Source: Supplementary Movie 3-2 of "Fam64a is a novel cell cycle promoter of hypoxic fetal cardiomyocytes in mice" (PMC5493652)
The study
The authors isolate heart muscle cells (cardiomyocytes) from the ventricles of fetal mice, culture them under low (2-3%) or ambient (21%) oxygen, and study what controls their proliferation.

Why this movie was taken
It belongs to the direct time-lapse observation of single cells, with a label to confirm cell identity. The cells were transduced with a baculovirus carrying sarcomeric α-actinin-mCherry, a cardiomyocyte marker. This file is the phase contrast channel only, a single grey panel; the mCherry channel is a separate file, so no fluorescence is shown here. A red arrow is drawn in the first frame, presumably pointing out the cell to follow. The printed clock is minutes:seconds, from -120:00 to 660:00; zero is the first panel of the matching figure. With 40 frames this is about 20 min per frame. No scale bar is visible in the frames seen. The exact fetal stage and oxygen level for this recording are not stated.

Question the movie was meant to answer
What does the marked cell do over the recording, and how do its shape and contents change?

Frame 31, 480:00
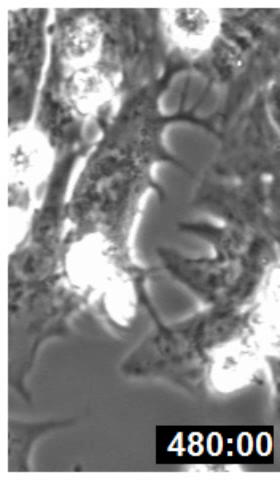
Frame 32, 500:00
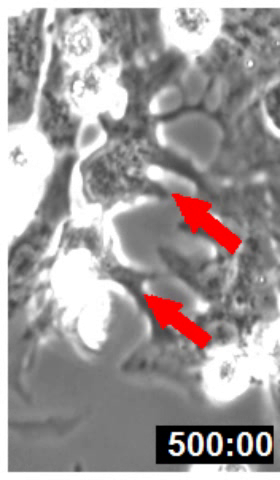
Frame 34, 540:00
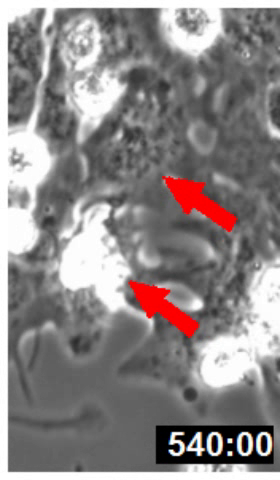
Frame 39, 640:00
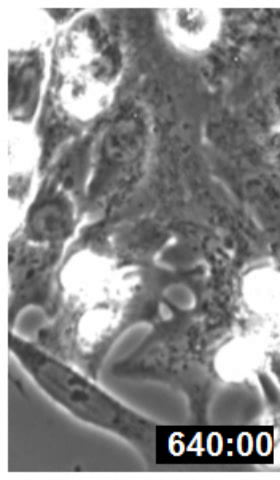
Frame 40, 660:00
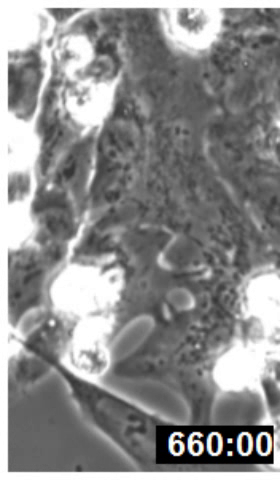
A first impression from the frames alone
A small dark bar stays between the daughters for about two hours: candidate midbody bridge. Seen: from 520:00 a short phase-dark mark lies where the furrow had closed almost completely. A similar mark crosses the bright line between the daughters at nearly the same place at 540:00, 560:00, 580:00 and 620:00, with a fainter trace at 640:00. Known: daughters often stay joined after furrowing by a dense midbody, and abscission can take hours; in heart muscle cells, midbody position has been used to help tell true division from binucleation. Inference: this may be the bridge that the notes could not exclude. It would mean that both daughters respread and rebuilt fibres before abscission. A membrane fold, an overlap of lamellae or an edge of the round cell could look the same, and the mark is only a few pixels wide.

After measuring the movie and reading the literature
Dark mark at dividing heart cells' border persists
In one dividing fetal mouse heart cell, a small dark mark stays near one end of the border between the daughters for about 100 minutes; whether it is the last bridge joining them is untested, and its place at the outer edge of the pair fits an ordinary border between cells at least as well.

The question is whether the two daughters of this fetal heart cell stay tied by a midbody bridge for about two hours after the furrow closes. The tests that would decide it (midbody or tubulin label, cytoplasmic continuity, fast sampling) cannot be run on these files, so the cause stays untested.

What is seen, in one cell of one: a short phase-dark bar near x 111, y 210, clear in 4 of 8 frames (540, 560, 580, 620 min), a gap between bright beads at 520, and faint at 600 and 640. An unconstrained search finds the same spot in 7 of 8 frames. Its median strength over six frames was matched at 0.00% of positions in 27 earlier windows and 0.06% in its own window; but by its weakest frame up to 0.94% of positions do as well, so persistence alone is not special.

Two measurements go against the bridge reading. First, position. At 500 min the furrow is at the same row, but against the companion alpha-actinin movie the bar starts about a fifth of the way in from the left edge of the labelled pair, and from 580 min lies on that edge, beside the unlabelled neighbour. The pair re-spreads to the right and the bar stays. A notch or lamella overlap where three cells meet would look like this, and beaded seams with dark gaps are common here. Second, the bright round cell. It moves more than the bar over frames 33-40, but is nearly still in frames 34-38, when the bar is clearest, and the bar fades as it leaves. Its halo may help to make the mark visible.

For a bridge: the bar arises at the furrow site, crosses the border line and has a plausible size. A midbody pushed to one side remains possible. Of four other divisions opened, one (Movie 4-1) shows a comparable off-centre dark tail; Movie 1 has a central dark neck for about 100 min, Movie 2 a continuous junction, and Movie 5 cannot test it.

The source paper does not discuss a midbody in the passages found, and estimates cytokinesis at about 35 min. Fig. 2d shows the 560 min frame with the mark unlabelled. Slow abscission is ordinary: adherent fibroblasts take 2-3 h, and alpha-actinin striations start to return during late telophase/cytokinesis. Even a true bridge of this duration would be expected.

Verdict: a real, nearly stationary mark at the end of the border, not its middle. Border notch about 48%, displaced bridge about 30%, round cell about 12%. Interest is low.

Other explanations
1) Midbody / intercellular bridge displaced to the left (about 30%). For: arises at the furrow row, crosses the bright border line, plausible size, similar off-centre tail in Movie 4-1. Against: edge position; no alpha-actinin thread or spot at it, though alpha-actinin need not mark a midbody; no comparable bar in Movies 1 and 2.
2) Edge, protrusion or halo of the overlying round cell (about 12%). For: the bar is clearest while that cell is nearly still beside it and fades as it leaves. Against: the site is already strong in frame 33 with the round cell lower, and the bar does not follow it down in 39-40.
3) Midbody remnant after abscission (about 7%): same appearance, not separable.
4) Drift, compression or splice artefact (about 3%): static reference stable; the mark is seen in several sharp frames.

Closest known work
NEAREST OPENED: PMC5823655 (passages): adherent fibroblasts normally take 2-3 h to finish abscission, longer after suspension and replating. Same: an hours-long interval before final separation. Differs: human fibroblasts, midbody proteins stained.
PMC4467976 (passages): in neonatal rat heart cells alpha-actinin striations start to return in late telophase/cytokinesis. Same: fibre rebuilding can begin before division ends. Differs: no persisting bridge followed in the passages read.
PMC7575716 (passages): Aurora B reporter and 30 min time-lapse of cardiomyocyte division; it cites Hesse et al. 2018 (midbody positioning and distance between daughter nuclei), which I did not read.
PMC8880351 (passages): time-lapse of cytokinesis and binucleation in human stem-cell heart cells; no persisting bridge in the passages returned.
PMC9730121 (searched for hour durations only, no match).
LEFT AS NEW: only one unlabelled, off-centre mark in one fetal mouse heart cell; no new principle.

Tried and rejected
Unconstrained ridge search jumped elsewhere in frame 37, so a 7 px search with saturation clipped and red arrows masked was used, at the cost of capping the measured wander. Automatic bar length and angle were unstable and are not used. The narrowest mCherry row is unreliable after frame 33 because the daughters touch. mCherry brightness is rescaled and differently focused between frames, so it is not compared over time. A null on each site's weakest frame does not single out the bar; only the median does. Independence from the round cell holds over frames 33-40 but is weak within 34-38.

